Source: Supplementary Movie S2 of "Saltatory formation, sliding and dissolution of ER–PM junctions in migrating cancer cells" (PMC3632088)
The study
The authors film migrating PANC-1 cells, a human pancreatic ductal adenocarcinoma line, to find where ER–PM junctions lie and how they behave as the cells move. At these junctions the two membranes are less than 25 nm apart.

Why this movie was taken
It covers the period when a migrating cell withdraws its tail. The cell expresses YFP–STIM1 (green), an ER membrane protein that senses calcium in the ER. It is treated with CPA (15 µM in the methods) to deplete ER calcium, so that STIM1 gathers at ER–PM junctions; bright puncta mark these junctions. Single panel, live confocal imaging at 37°C, section closest to the coverslip. The printed clock runs from 0 to 44 min over 23 frames, about 2 min apart. The scale bar is probably 10 µm, as in the matching figure; its length is not printed in the movie. No label marks the tail or the direction of migration.

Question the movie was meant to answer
What, if anything, happens to the number, position and brightness of the ER–PM junctions while the cell's tail retracts?

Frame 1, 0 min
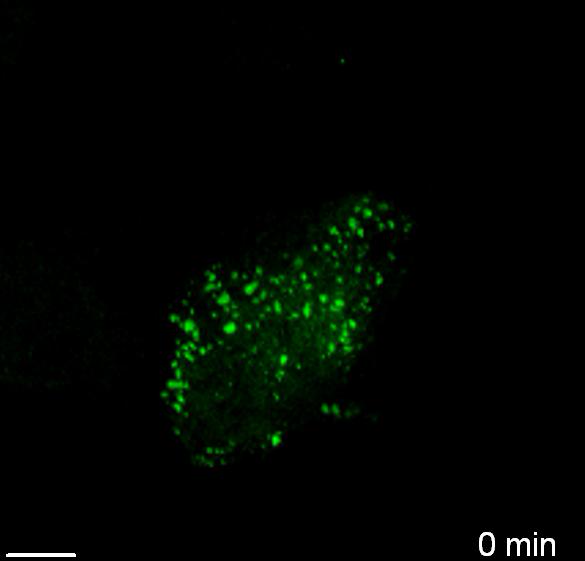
This PANC-1 cell already has depleted ER calcium stores, and its STIM1 has gathered at sites where the ER lies against the plasma membrane. STIM1 spans the ER membrane and senses calcium in the lumen; with full stores it is spread through the ER. CPA blocks the SERCA pumps, so calcium leaks out without being replaced. From other work, STIM1 then oligomerizes, and its cytosolic tail binds plasma-membrane phosphoinositides and Orai channels, trapping it at junctions and opening calcium entry.

Here dozens of discrete puncta dot the cell's underside over a weak haze, probably STIM1 still in the deeper ER. The junctions are unevenly distributed: large ones crowd one broad margin and many fill the narrower extension, while much of the cell body near the opposite, rounded end has few. A short row lies apart from the main cluster, probably in a thin process still joined to the cell. A neighbour barely expresses the reporter.

A migrating cell must detach and contract its rear, so the movie tests whether junctions there persist, move or dissolve as the membrane withdraws. One frame cannot identify the tail; the narrow extension and the rounded end are both candidates. Punctum brightness reports accumulated STIM1, but also depends on closeness to the focal plane.

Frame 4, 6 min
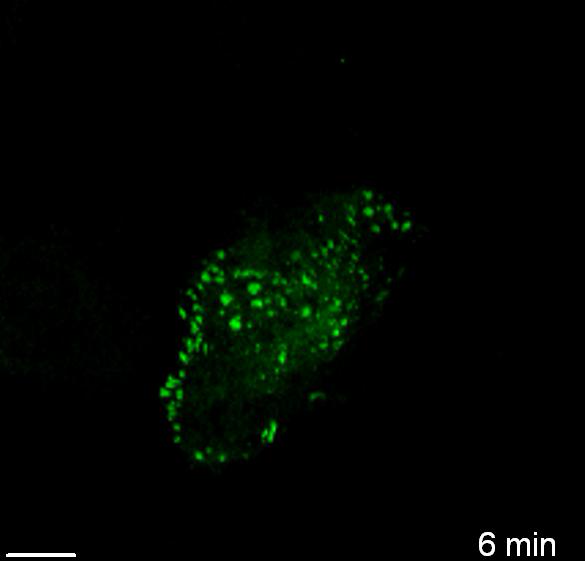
The cell is drawing in the side that bears the thin process, while the broad margin opposite starts to creep outward. The separate row of junctions shortens, dims overall to one short streak and shifts about 2.5 µm toward the body (if the bar is 10 µm). The process is probably retracting with its junctions; their dimming could mean STIM1 dispersal, lost contacts or membrane lifting out of focus. Junctions on the adjoining flank also move inward, and those along the outer side of the narrow extension fade, though its tip keeps bright ones. Beyond the broad margin, faint STIM1 signal reaches 2–3 µm farther, so ER is probably entering newly spread membrane.

Elsewhere the junctions are long-lived: several large ones beneath the body stay recognizable with only slight displacement, suggesting they are held in place, perhaps by ER tethers or the cortex. At the rounded end, scattered faint puncta on the rim give way to fewer, brighter ones, while a cluster on its flank stretches into parallel streaks, consistent with local tension. Wholesale tail withdrawal is not yet evident, so the tail remains unidentified.

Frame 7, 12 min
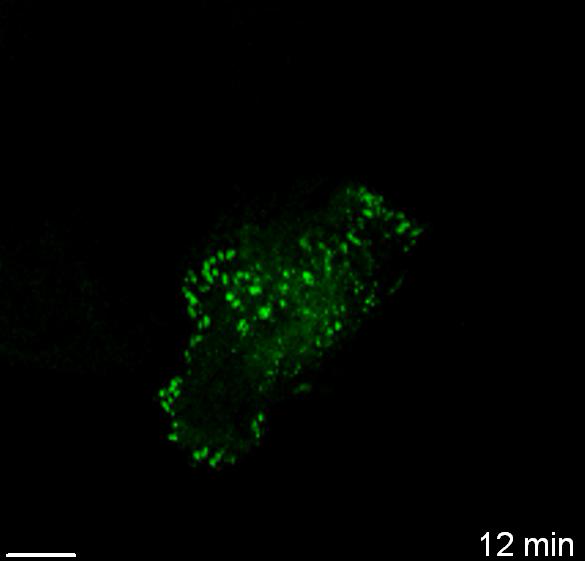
The cell appears to be narrowing toward its rounded end, which now looks the likelier tail. The flank junctions there shift inward by nearly 2 µm (if the bar is 10 µm) and dim, and the margin joining this end to the broad side draws in and carries fewer puncta, leaving a lobe with a shallow neck. The end itself has barely moved, and STIM1 clusters on its tip rim enlarge and brighten, their summed signal rising by more than half. Adhesions probably still hold it while actomyosin contracts the sides. Junctions at the tip are building up rather than dissolving, by merging or by recruiting more STIM1.

The remnant of the thin process keeps creeping inward, still faintly carrying STIM1, so retraction need not abolish its contacts. At the opposite side, faint STIM1 signal moves another 2–4 µm beyond the broad margin, and the narrow extension's tip gains junctions, hinting that this side is protruding. The large junctions beneath the body last through the interval, drifting a micrometre or so and changing shape, so they are long-lived but not rigidly fixed. Fine new puncta on the outer flank may be new contacts or membrane entering focus.

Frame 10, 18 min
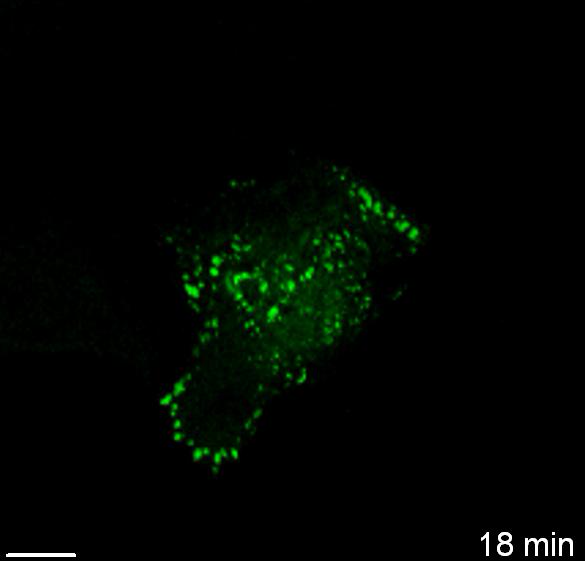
The cell now looks polarized: it keeps spreading away from the rounded end, which strengthens that end as the tail. Faint STIM1 signal beyond the broad margin moves out by another 3–6 µm, and sparse puncta appear in it, up to about 10 µm (if the bar is 10 µm) ahead of the older junctions there. ER is probably entering a thin lamella and making new contacts, although membrane settling into focus could look similar. At the narrow extension, junctions line up into a bright row along the edge.

The tail has not yet let go. Its neck slims as flank junctions move inward by 1–2 µm, while those on its tip rim stay nearly still and brighten further, to roughly four times their summed signal at the start. The body's signal does not rise with them, so a focus change is an unlikely cause; STIM1 is probably gathering where the tail still holds. A streak near the neck joins the body's edge and brightens, showing that inward movement need not dissolve a junction. Beneath the body, large junctions rearrange into an arc, perhaps as cortex or ER shifts around them.

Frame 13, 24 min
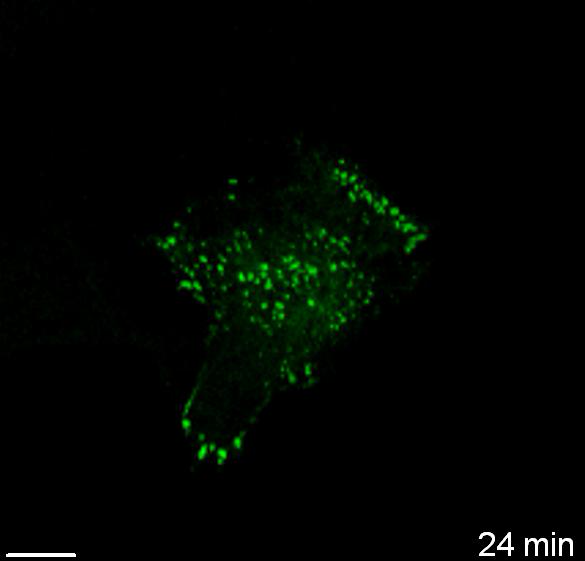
The tail has begun to release on one side: a corner of the rounded end pulls in by about 3–4 µm (if the bar is 10 µm), leaving a straighter edge, while the tip barely moves. Adhesions at that corner have probably yielded to actomyosin tension, with those at the tip still holding. This further supports the rounded end as the tail.

STIM1 clusters at the corner travel inward with the edge, then give way to a thin streak ending in one bright punctum. Some junctions may have merged or stretched, while others lost STIM1 or left focus. Along the tail's opposite flank and at the neck, puncta fade to a faint line or disappear, so persistence is selective: a few bright junctions remain at the tip.

Under the body, the arc breaks into separate puncta, showing that these junctions remodel within minutes. Toward the probable front, the row on the narrow extension stays bright and advances slightly, and puncta strengthen at the broad margin's corner, consistent with contacts being built there.

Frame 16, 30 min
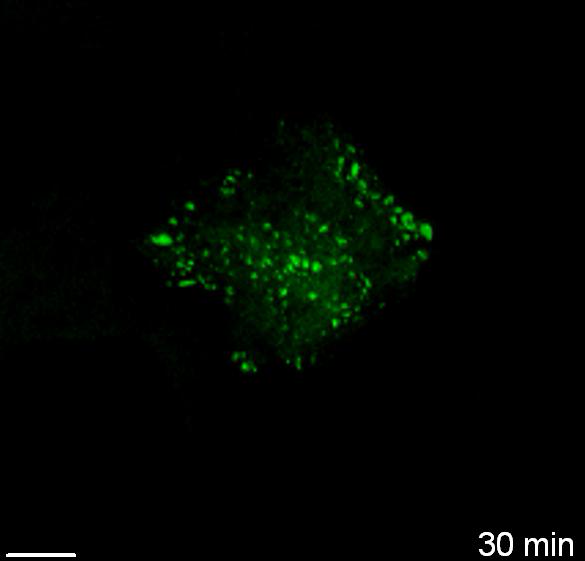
The tail has now let go, confirming the rounded end as the rear. Its tip creeps inward by only 1–2 µm until 26 min, then travels roughly 7 µm in the next two minutes and about 5 µm more by 30 min (if the bar is 10 µm). The last adhesions there have probably failed, letting stored tension and actomyosin contraction pull the rear in.

STIM1 puncta ride inward with the tip, so junctions need not all dissolve before withdrawal and the ER probably moves with the membrane. Yet the heaviest loss comes with the recoil itself: the tip's summed punctate signal holds until 26 min, drops by about two-thirds by 28 min and is near a fifth by 30 min, leaving a small cluster with one bright punctum. Puncta across the rest of the cell keep their summed signal through the fastest step, so the loss is local; STIM1 dispersal, lost contacts or membrane lifting from focus could explain it. The neck's puncta shift only about 2 µm.

Under the body, several large junctions hold their places through the recoil, while some smaller ones fade into a brighter haze. Along the advancing sides, faint STIM1 signal extends a few micrometres farther, and junctions at both corners gather into larger groups, suggesting local merging or further STIM1 recruitment.

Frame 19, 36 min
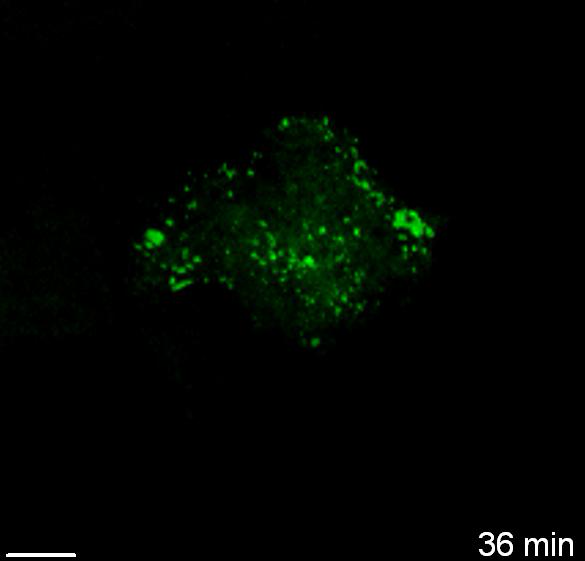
The cell is finishing its tail retraction and folding the remnant into its body. The tail's last STIM1 cluster moves inward by another 4 µm by 32 min (if the bar is 10 µm), shrinks and dims, and cannot be distinguished by 34 min. Haze brightens across the cell at 32–34 min, but nearby rear puncta stay bright and the cluster is still absent once contrast recovers at 36 min, so a whole-plane focus shift does not explain its loss. Contacts may be dismantled as surplus membrane is taken in, or lifted locally off the coverslip. Calcium-store refilling is an unlikely cause, since STIM1 stays clustered elsewhere. The rear margin beside it draws in by about 3 µm, and the former tail base by up to 8 µm. Of the margin's two puncta at 34 min, one fades in place and the other persists without brightening, so this looks like loss rather than merging.

Junctions consolidate away from the rear. At one lateral corner separate puncta become a large, compact patch, while the opposite corner's streak rounds up and the edge there creeps outward. New puncta brighten along the front. Under the body, neighbouring junctions coalesce into a brighter one, so total counts can fall without all contact being lost.

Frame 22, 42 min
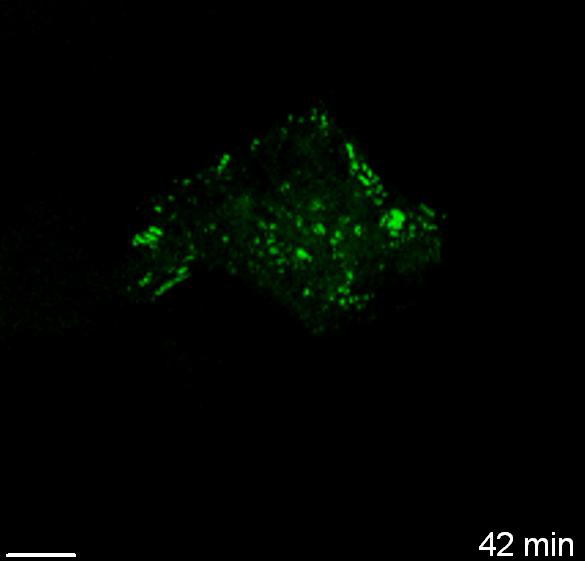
The cell is still gathering in its rear, though more slowly. The point of the rear margin that carries its last STIM1 punctum moves only 1–2 µm (if the bar is 10 µm), but the former tail base beside it draws in by about 3–5 µm and straightens toward the lateral corner. The punctum dims by more than half by 38 min and barely rises above the haze from 40 min. Faint STIM1 signal still reaches this margin, so the ER has not wholly left; STIM1 dispersal or loss of tight contact now seems likelier there than the edge simply lifting out of focus. Clusters just inside the margin and large junctions under the body persist, so the loss is local.

Elsewhere the cell keeps spreading. The front tip narrows and advances by 1–2 µm. At one lateral corner the compact patch slides inward by about 2 µm while small puncta appear outside it, suggesting new contacts in fresh lamella. At the opposite corner the rounded cluster resolves into parallel bars and a nearby streak lengthens, so its consolidation was reversible. Junctions along the front flank also line up in rows, probably guided by actin bundles or adhesions, which are unlabelled here.

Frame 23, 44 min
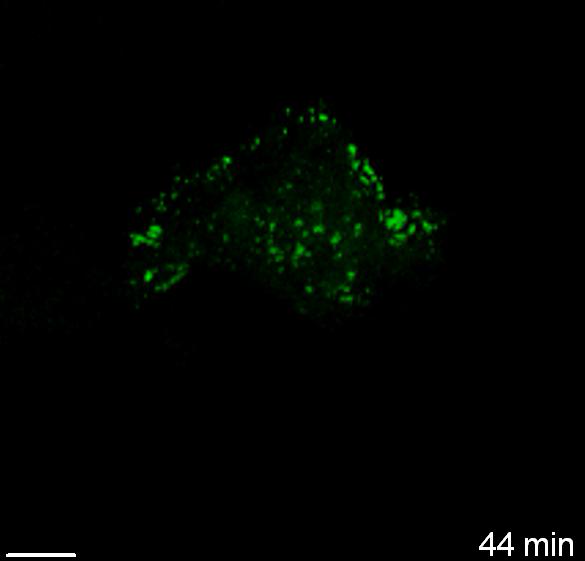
The cell is close to settled after retraction: its outline changes little, with the rear margin's faint edge receding by 1–2 µm, and it keeps remodelling its junctions instead of losing them wholesale. At the rear margin no punctum returns, but signal drops by about a fifth across the whole cell in these two minutes, so a slight focus shift or bleaching probably contributes. Just inside, a scattered row of puncta condenses into a short bar, while most large junctions under the body hold position; the brightest one dims and becomes irregular.

Toward the front, a short streak on the flank gives way to one punctum and several smaller ones along the edge. At one lateral corner the compact patch stays put while puncta outside it enlarge, supporting new contacts there; at the opposite corner the long streak dims.

Over the whole movie, tail-tip junctions build up while the tip holds, move inward with the membrane, lose most of their STIM1 during the recoil and disappear as withdrawal ends, while those elsewhere persist or reorganize. This points to local loss, although STIM1 alone cannot separate dismantled contacts from STIM1 leaving them.

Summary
STIM1 senses calcium in the ER. With stores emptied by CPA, it clusters where the ER touches the plasma membrane, so its puncta mark those junctions. At 0 min dozens lie along the margins and under the body of this PANC-1 cell. From the first minutes faint STIM1 signal creeps out beyond the broad margin, reaching about 10 µm farther in places by 18 min (if the bar is 10 µm), while by 12 min the flanks near the opposite, rounded end draw in, so that end is probably the tail. Its tip stays put until 24 min, probably because adhesions resist actomyosin contraction, and junctions on its rim enlarge and brighten about fourfold by 18 min. One tail corner yields by 24 min, and after 26 min the tip recoils about 12 µm in four minutes, carrying a fast-dwindling STIM1 cluster. That cluster is gone by 34 min, and the rear margin's last punctum has nearly vanished by 40 min. Meanwhile the front advances, junctions under the body persist or regroup, and those at the lateral corners gather into large patches. By 44 min the outline has nearly settled.

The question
The movie answers it partly. Tail-tip junctions build up while the tip holds (0–18 min) and stay bright to 26 min, even as those on the tail's flanks fade. They move inward with the membrane during recoil, but lose about two-thirds of their summed punctate signal in its first two minutes (26–28 min), fall to about a fifth by 30 min and are absent from 34 min. Puncta elsewhere keep their summed signal through the fastest step, and many persist or reorganize through 44 min, so the loss is local, not a general collapse of STIM1 clustering or a simple focus shift. Whole-cell number and brightness are less clear, because puncta merge and rearrange, haze varies and the signal dims late. STIM1 in a single confocal section cannot tell whether tail contacts came apart, lost STIM1 or lifted off the coverslip, and this is one cell.

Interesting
First, lateral-corner junctions consolidate into large patches around recoil (24–36 min), and one later resolves into bars. Released tension or returning membrane may let contacts merge; the timing is clear, the cause a guess. Sever the tail by laser, with and without myosin inhibition, and image STIM1 alongside a membrane marker.

Second, junctions build up at the tail tip before it releases, and line up in rows and streaks at edges. Adhesions or actin bundles may guide ER contacts: in Caco-2 cells the ER tether VAPA anchors ventral contacts to focal adhesions and aids their disassembly (PMC10917420). The build-up and alignment are clear, the guide unknown here; co-image actin and paxillin, then disrupt each.

Third, this cell retracts and spreads despite CPA. Cyclic release from stores may be dispensable, with calcium entry through Orai perhaps sustaining contraction; blocking store-operated entry strongly suppresses migration of pancreatic cancer cells (PMC4785603). I am fairly sure of the behaviour but not of this reading, since depletion was not measured and there is no untreated control. Image ER and cytosolic calcium while blocking Orai, comparing retraction with untreated cells.

